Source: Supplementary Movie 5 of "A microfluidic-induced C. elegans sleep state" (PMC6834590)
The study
The authors film day 1 adult C. elegans in microfluidic chambers, where they switch between moving and brief quiescent bouts, and test the behavioural properties of these bouts and what regulates them.

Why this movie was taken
It is part of the stimulus-response tests. Two wild-type (N2) animals, shown one after the other, receive a weak mechanical stimulus from push-down valves (15 psi, 0.5 s pulse) in 110 × 1100 µm chambers. The first was classed as awake before the pulse, the second as quiescent (labelled "Sleep"). Bottom: video of the worm, apparently background-subtracted as in the companion movies; no fluorescent marker is described. Top: activity (0 to 1, arbitrary units), from pixels that change between consecutive frames. The bar "Weak Mech" marks the stimulus; "Wake" and "Sleep" are the authors' state labels. Valve movement itself causes an artefact of about 2 s in the activity signal. The time bar is 2 s; no clock or length scale is printed.

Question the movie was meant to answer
How does each animal behave before and after a weak mechanical stimulus, and does this depend on its prior state?

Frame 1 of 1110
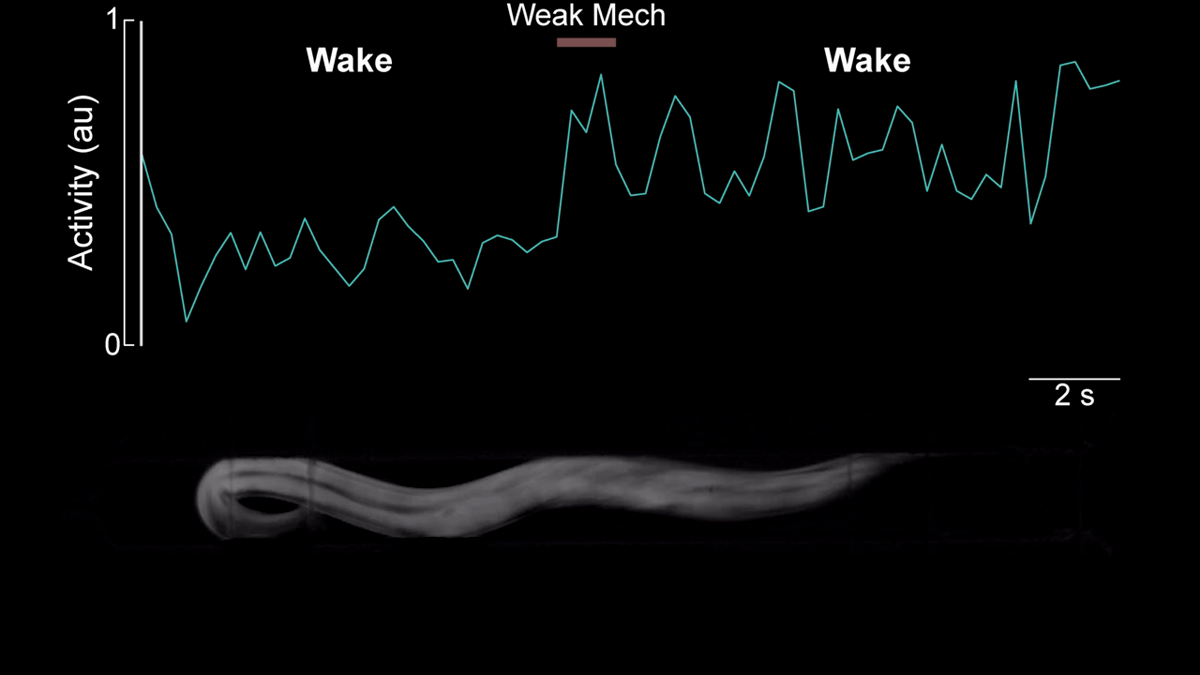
The system is one adult nematode whose nervous system sets both its movement and its readiness to respond. In C. elegans, body-wall muscles on the dorsal and ventral sides contract alternately under motor-neuron control, bending the body against its pressurised interior, while command interneurons select forward or backward movement. From other work, touch receptor neurons such as ALM, AVM and PLM carry mechanosensory channels and feed this circuit, whereas sleep-promoting neurons such as RIS and ALA can quiet behaviour. The weak valve pulse asks whether the same mechanical input drives movement equally from wake and from quiescence.

This first animal is classed as awake. Its body carries shallow alternating bends within the narrow chamber, and one end is folded back in a hairpin; this is probably the head, since the opposite end tapers finely like a tail. Such a deep bend fits active muscle and an animal turning in confinement, but a single still cannot show motion.

The cursor sits at the start of an already drawn trace, which stays mostly around 0.2–0.4 before the pulse, with one early dip near 0.1, so wakefulness here includes modest movement. Activity is higher after the pulse, though its first 2 s or so include valve artefact.

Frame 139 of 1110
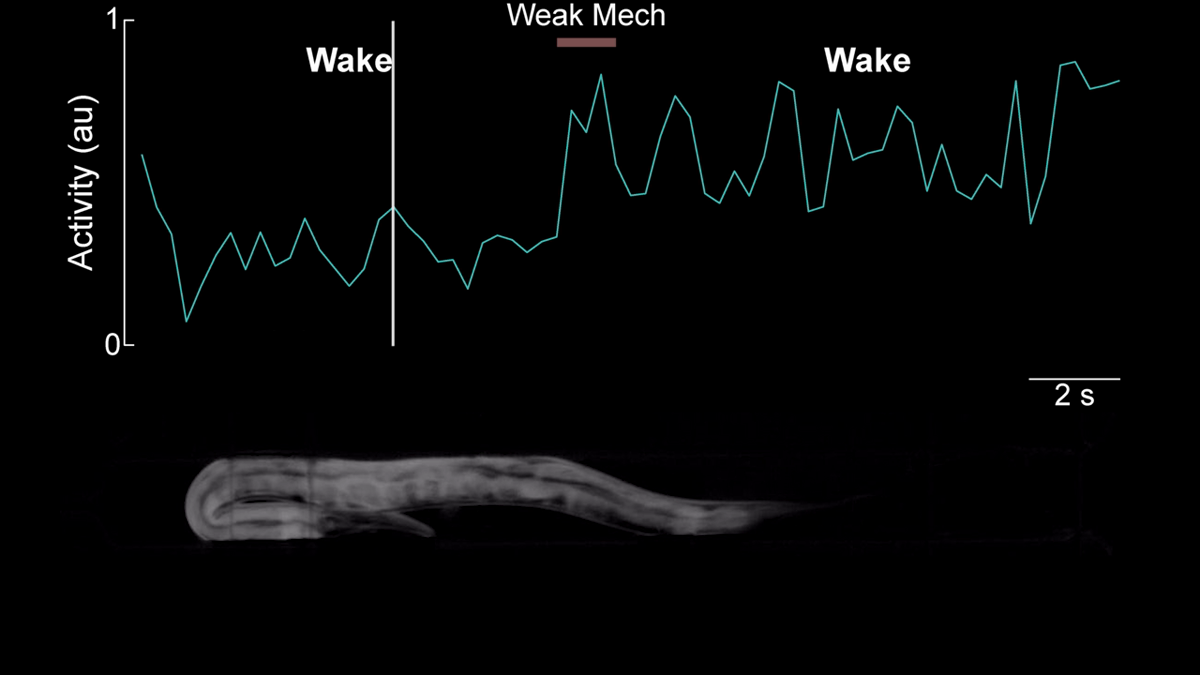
The awake worm is turning around spontaneously, before any stimulus, by threading its body through the hairpin. It does not start at once. In the first two thirds of a second its head partly opens the hook and folds it again, the briskest movement of the interval. The trunk then almost rests at the early activity dip and its tail end shifts slightly away from the fold, while the head goes on swinging inside the hook for another second or two.

Steady threading takes over from about 3 s and dominates the second half of these 5.5 s of trace time. The bend stays in nearly the same place while the folded end lengthens and slides back alongside the trunk, and the fine tail is drawn toward the bend. A row of large internal compartments, probably oocytes or embryos, shifts the same way, so tissue is now passing through the fold. If the folded end is the head, this is forward movement, with muscle on the inner side of the fold probably contracting as each segment passes through. The trough behind the fold flattens as the trunk presses along the wall. Activity of only about 0.2–0.4 thus includes real, slow locomotion, and the early dip was a brief lull within wake.

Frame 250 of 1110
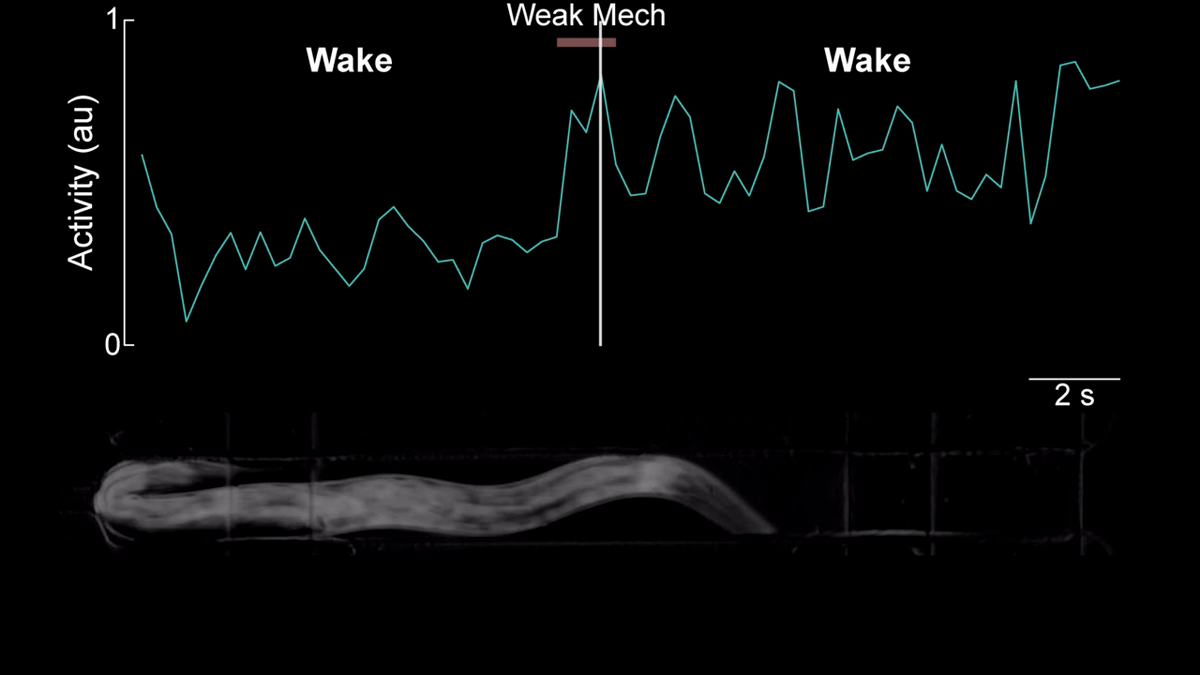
The awake worm was already finishing its turn when the pulse arrived, and it speeds up once stimulated. For most of these 4.6 s it keeps threading slowly forward. The tail sweeps across to the opposite wall and is drawn back toward the fold, while the other end slides past it. That leading end has a translucent, tapering tip that swings from side to side, which supports calling it the head.

The change comes within about a third of a second of the pressed chamber edges appearing. By about 1 s after pulse onset, the head-bearing arm is far longer, having grown about three times faster than before, the tail arm is short, and deep alternating bends have replaced the nearly straight trunk. Pixel activity near 0.7 includes valve artefact, but this much change in posture is real movement. Mechanosensory input probably boosted the forward circuit (PVC and AVB in other work) rather than triggering a reversal. The fold also shifts toward the nearby chamber end while the valve is down, perhaps through backward slip or fluid pushed by the valve, so some displacement may be passive.

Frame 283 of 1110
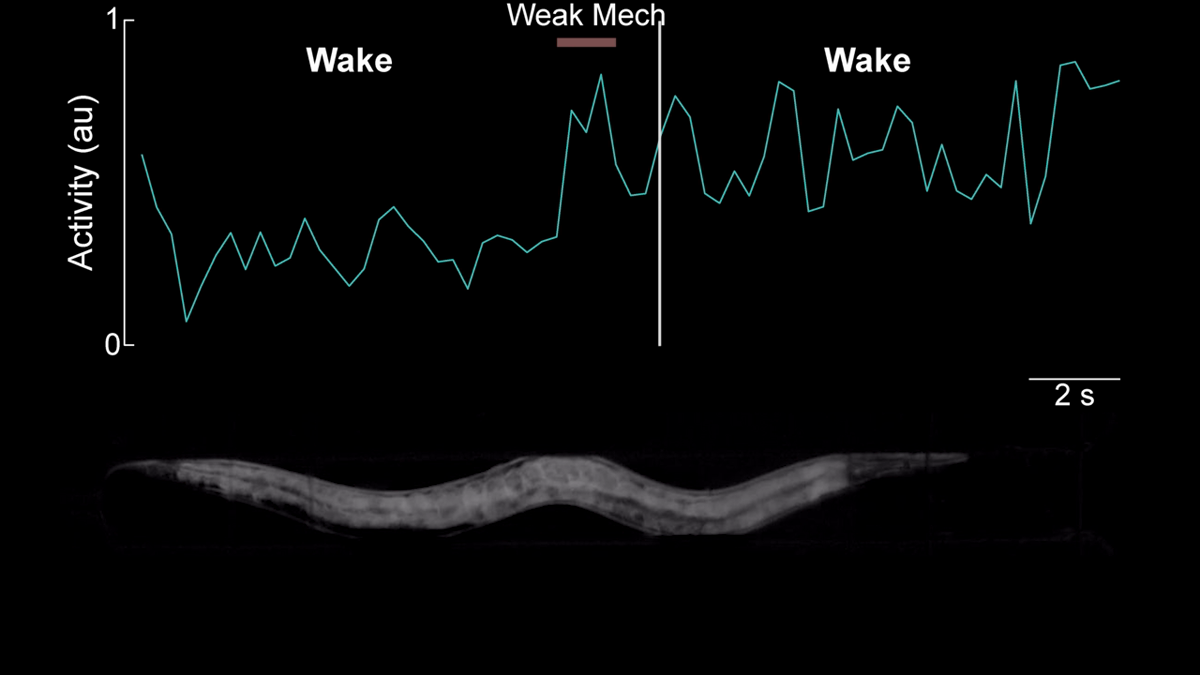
The awake worm completes its turn and is now crawling forward with its whole body stretched along the chamber. Within the first third of a second, as the valve lifts, the tail slips out of the fold, while the head swings from one wall to the other and curls against it. The head then extends along that wall, its translucent front region (probably the pharynx) reaching further forward.

Over the next second, two alternating bends travel from head toward tail, the direction expected for forward locomotion. In other work, B-type motor neurons driven by AVB carry such waves along dorsal and ventral muscle. The bends move backward relative to the chamber, whereas the egg-like compartments and mid-body advance little, so much of each wave slips instead of giving thrust. Slip could also have caused the fold's earlier shift, but because that shift came and went with the valve, a passive contribution stays possible.

Activity is about 0.8 during the abrupt unfolding and then settles near 0.5, just over 2 s after pulse onset. Valve artefact should largely be over, so activity still above the pre-pulse 0.2–0.4 now mostly reflects locomotion.

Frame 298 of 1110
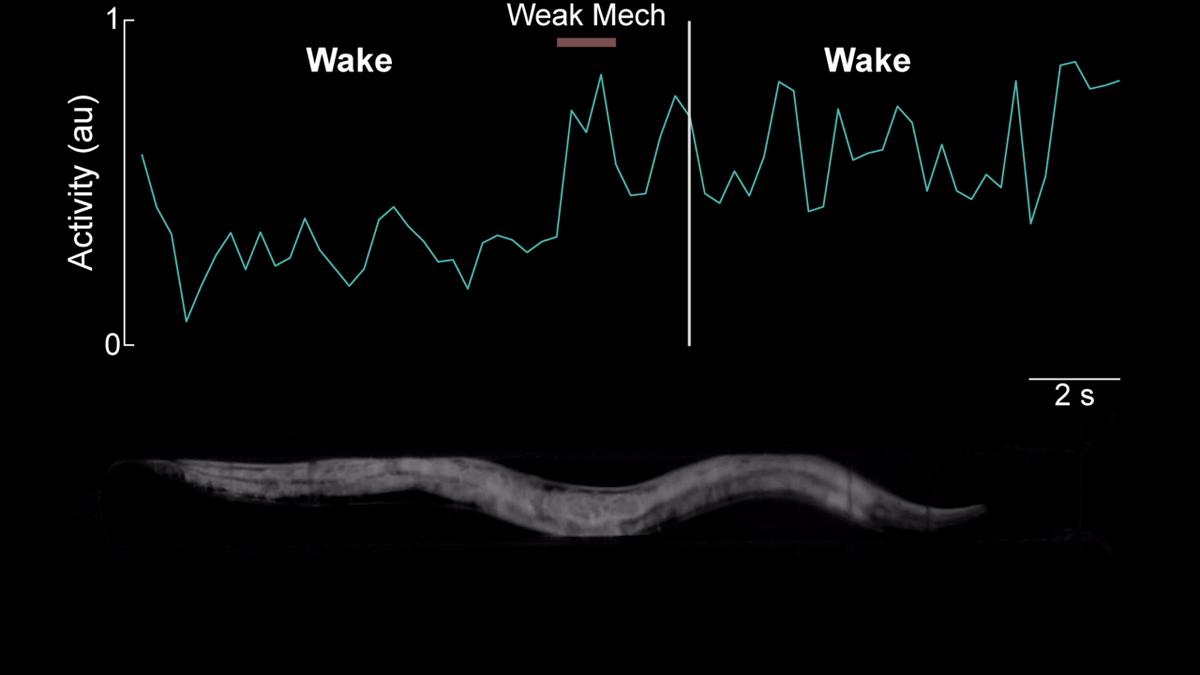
The awake worm keeps up vigorous forward undulation after the pulse, starting a new wave at the head while older bends run on toward the tail. Over about 0.65 s of trace time, the head first sweeps from one wall to the other, creating a fresh bend behind the pharyngeal region, and its tip then curls back from the wall. The existing bends slide tailward, and the egg-bearing mid-body passes from one wall to the opposite one, which implies that its dorsal and ventral muscles have exchanged contraction and relaxation. The rear trough flattens as the tail third straightens along the wall.

Head and tail tips both advance a little, much less than the bends move backward, so thrust exists but slip still dominates. Probably the smooth, wide chamber gives the body little to push against.

Activity is about 0.65 during the head sweep and peaks near 0.76 as the mid-body changes walls, nearly 3 s after pulse onset. Being past the expected valve artefact, this supports sustained post-stimulus arousal, though a spontaneous speed-up after completing the turn could contribute.

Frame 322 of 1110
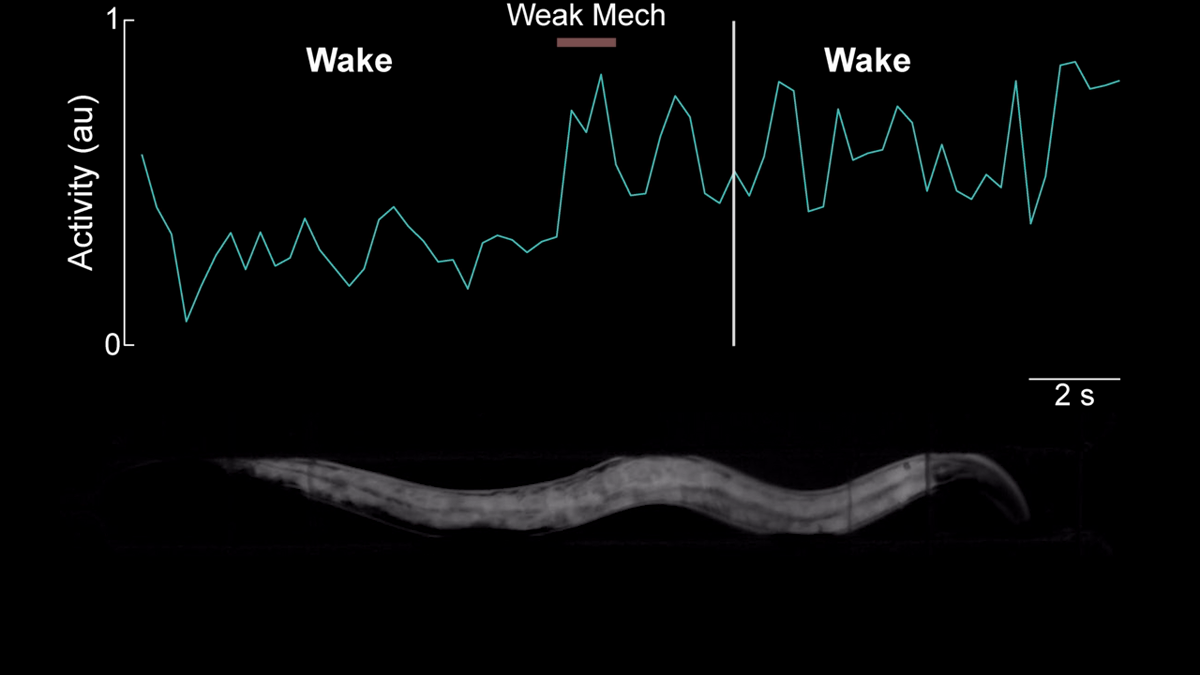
The awake worm keeps crawling forward, and the bend wave that began at its head now shapes the whole body. Over about 1 s, the head sweeps across to the opposite wall, slides a little along it, then curls its tip back, so dorsal and ventral head muscles have probably alternated again. Behind it the bends run tailward: the egg-bearing mid-body switches walls once more, and the previously straight tail third takes up the trough.

The head and the egg-like compartments gain some ground, and the tail is drawn forward from its chamber end. The bends still travel backward farther than the mid-body advances, so slip persists, but thrust looks somewhat better than before.

Activity is about 0.7 during the head sweep and falls to about 0.45 as the head slides along the wall and curls, up to nearly 4 s after pulse onset. Because undulation never stops, this fall reflects changing speed within wakefulness, not a quiescent bout, and arousal remains above most of the pre-pulse level.

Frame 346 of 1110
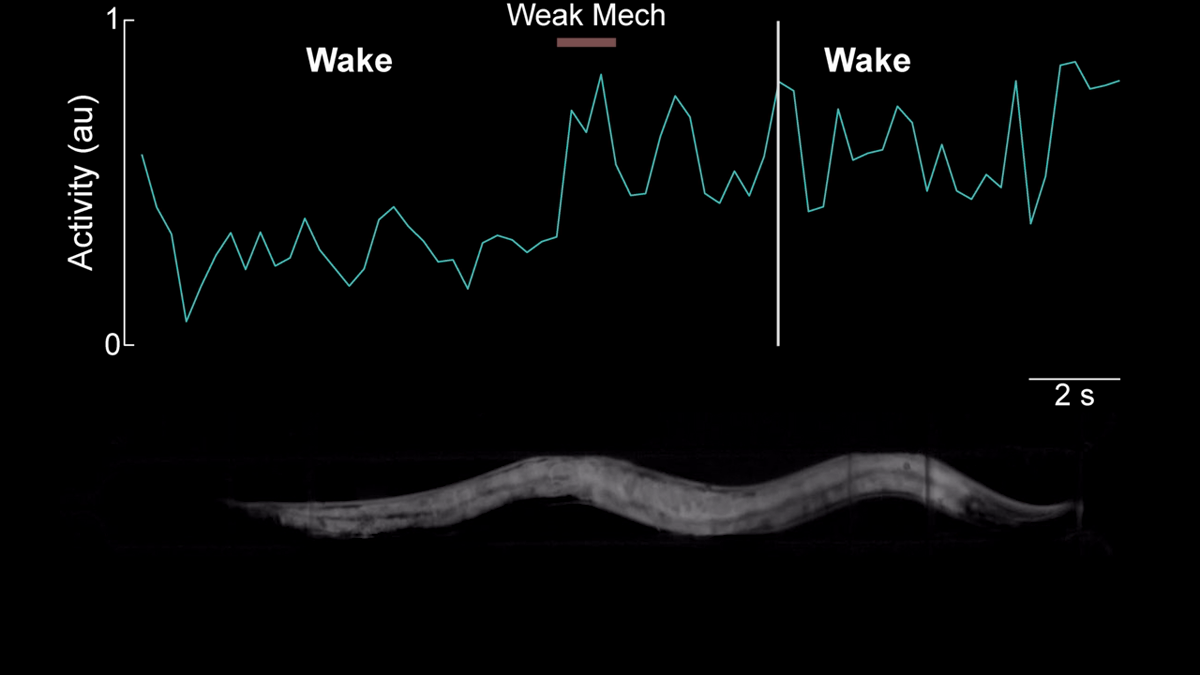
The awake worm is still crawling forward almost 5 s after the pulse, and its head has now reached the far end of the chamber. Over this 1 s the head first curls more deeply against the wall, then opens out and extends until its tip meets the end barrier. The muscles that held the curl have probably relaxed while the opposite side contracts.

Behind the head, crests and troughs keep running tailward, and the tail leaves its wall as the trough enters it. The gut just behind the pharynx moves forward noticeably, while the tail tip gains less. Head extension therefore reflects both unbending and some real thrust, with slip persisting.

Activity is about 0.5 during the curl and its opening and rises only to about 0.6 as the head extends, well beyond the valve artefact. This strengthens the case for continued arousal. Nose contact may now add its own mechanosensory input (through ASH, FLP and OLQ in other work), but no reversal is visible yet.

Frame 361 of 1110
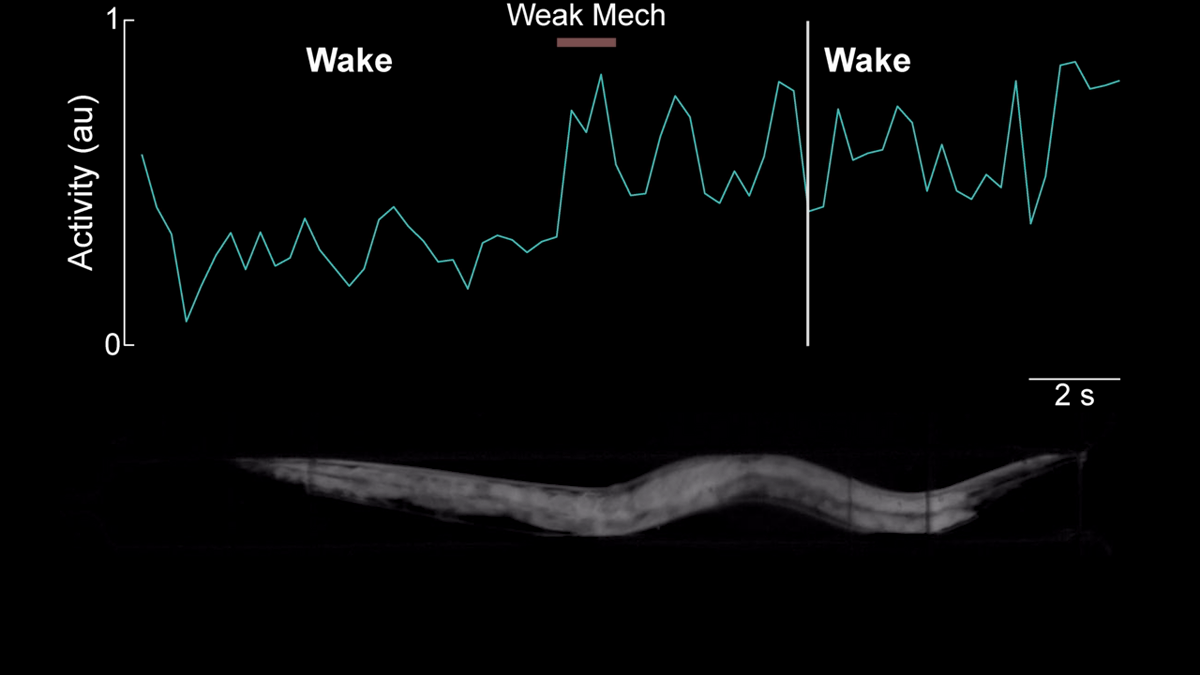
The awake worm is still driving forward undulation about 5.5 s after the pulse, but the chamber end now blocks its head and turns that drive into bending. Over about 0.65 s, the head first buckles into a steep curl against the end, its tip reaching the side wall, while the gut just behind the pharynx pushes slightly forward. The curl then opens until the head lies obliquely into the corner, with no further clear advance of the gut.

The head curl has left a new bend behind the pharynx, and the older crest and trough keep running tailward. The tail crosses to the opposite wall early on, but its tip gains no lasting ground. This wave direction argues against a reversal, so nose contact has not yet visibly switched the circuit from forward to backward command.

Activity is near 0.8 in both halves of this short interval, among the strongest since the valve artefact ended. Meeting the barrier has therefore not damped the motor drive: the muscles keep changing the shape of the whole body even though it gains almost no ground.

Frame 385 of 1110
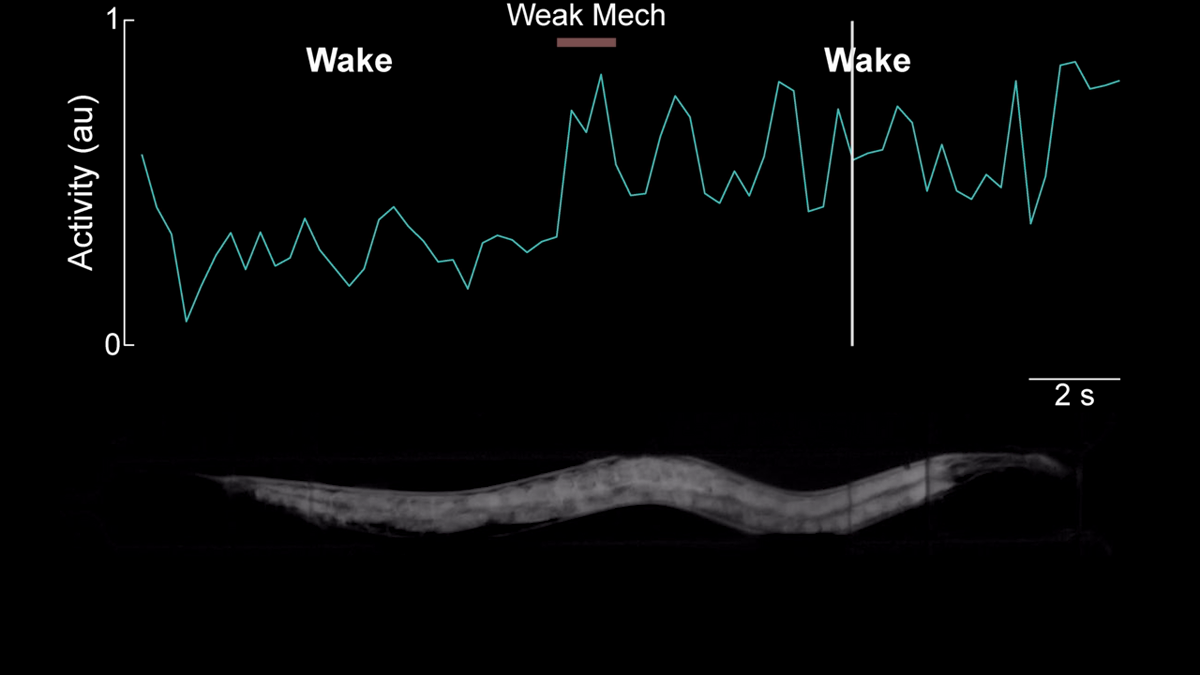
The awake worm is still undulating about 6.5 s after the pulse, but against the chamber end it now loses ground. Over this 1 s its body first edges forward, with tail and front of the gut both advancing slightly while the head stays wedged in the corner. That advance then stalls, and in the last third the tail, mid-body and gut slide back together past where they began. The head slides along the wall into a new bend, and its tip peels away and draws slightly back from the barrier.

The older crest and trough move tailward throughout, though late on much of that shift is the body carrying them back. A true reversal should send waves from tail to head, which is not clear here. The retreat is therefore more likely slip or push-off from the barrier, although a brief backward command, perhaps evoked by nose contact, cannot be excluded.

Activity drops to about 0.43 while the head is wedged and the advance stalls, then reaches about 0.7 as the body slides back. Because bends keep running tailward through the low point, it reflects a blocked head and slower sweeping, not lost arousal.

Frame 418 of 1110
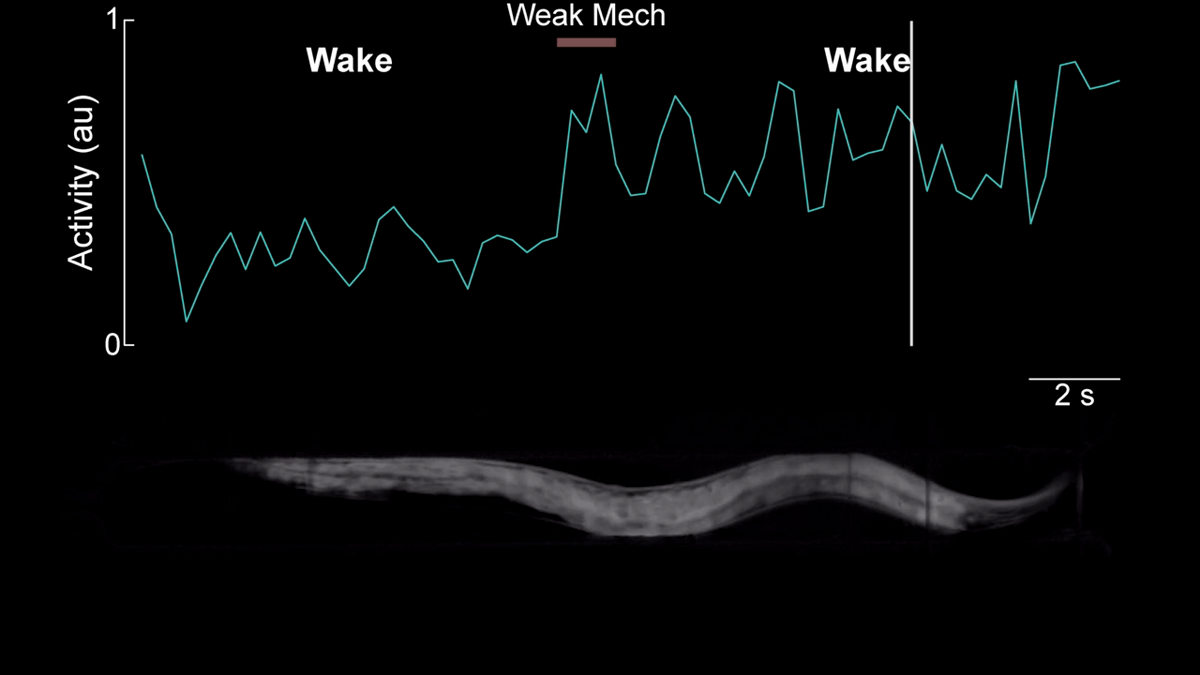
The awake worm keeps running forward waves against the blocked chamber end almost 8 s after the pulse, alternately gaining and losing ground. Over about 1.3 s, its tail and front gut first edge forward while the head curls steeply across to the opposite wall. As the head straightens with its tip near the corner, the body slides back. It then advances again, ending with the tail forward of its start, while the head tip curls the other way.

The head sweep adds a new bend behind the pharynx, and older bends keep running tailward, even through the backward slide. This repetition makes push-off or slip a better explanation than a brief backward command, and suggests a similar cause for the previous retreat.

The tail third crosses rapidly between walls, blurring mid-sweep, so its dorsal and ventral muscles have probably exchanged roles. Activity holds near 0.6 and peaks at about 0.73 as this sweep completes, consistent with continued arousal.

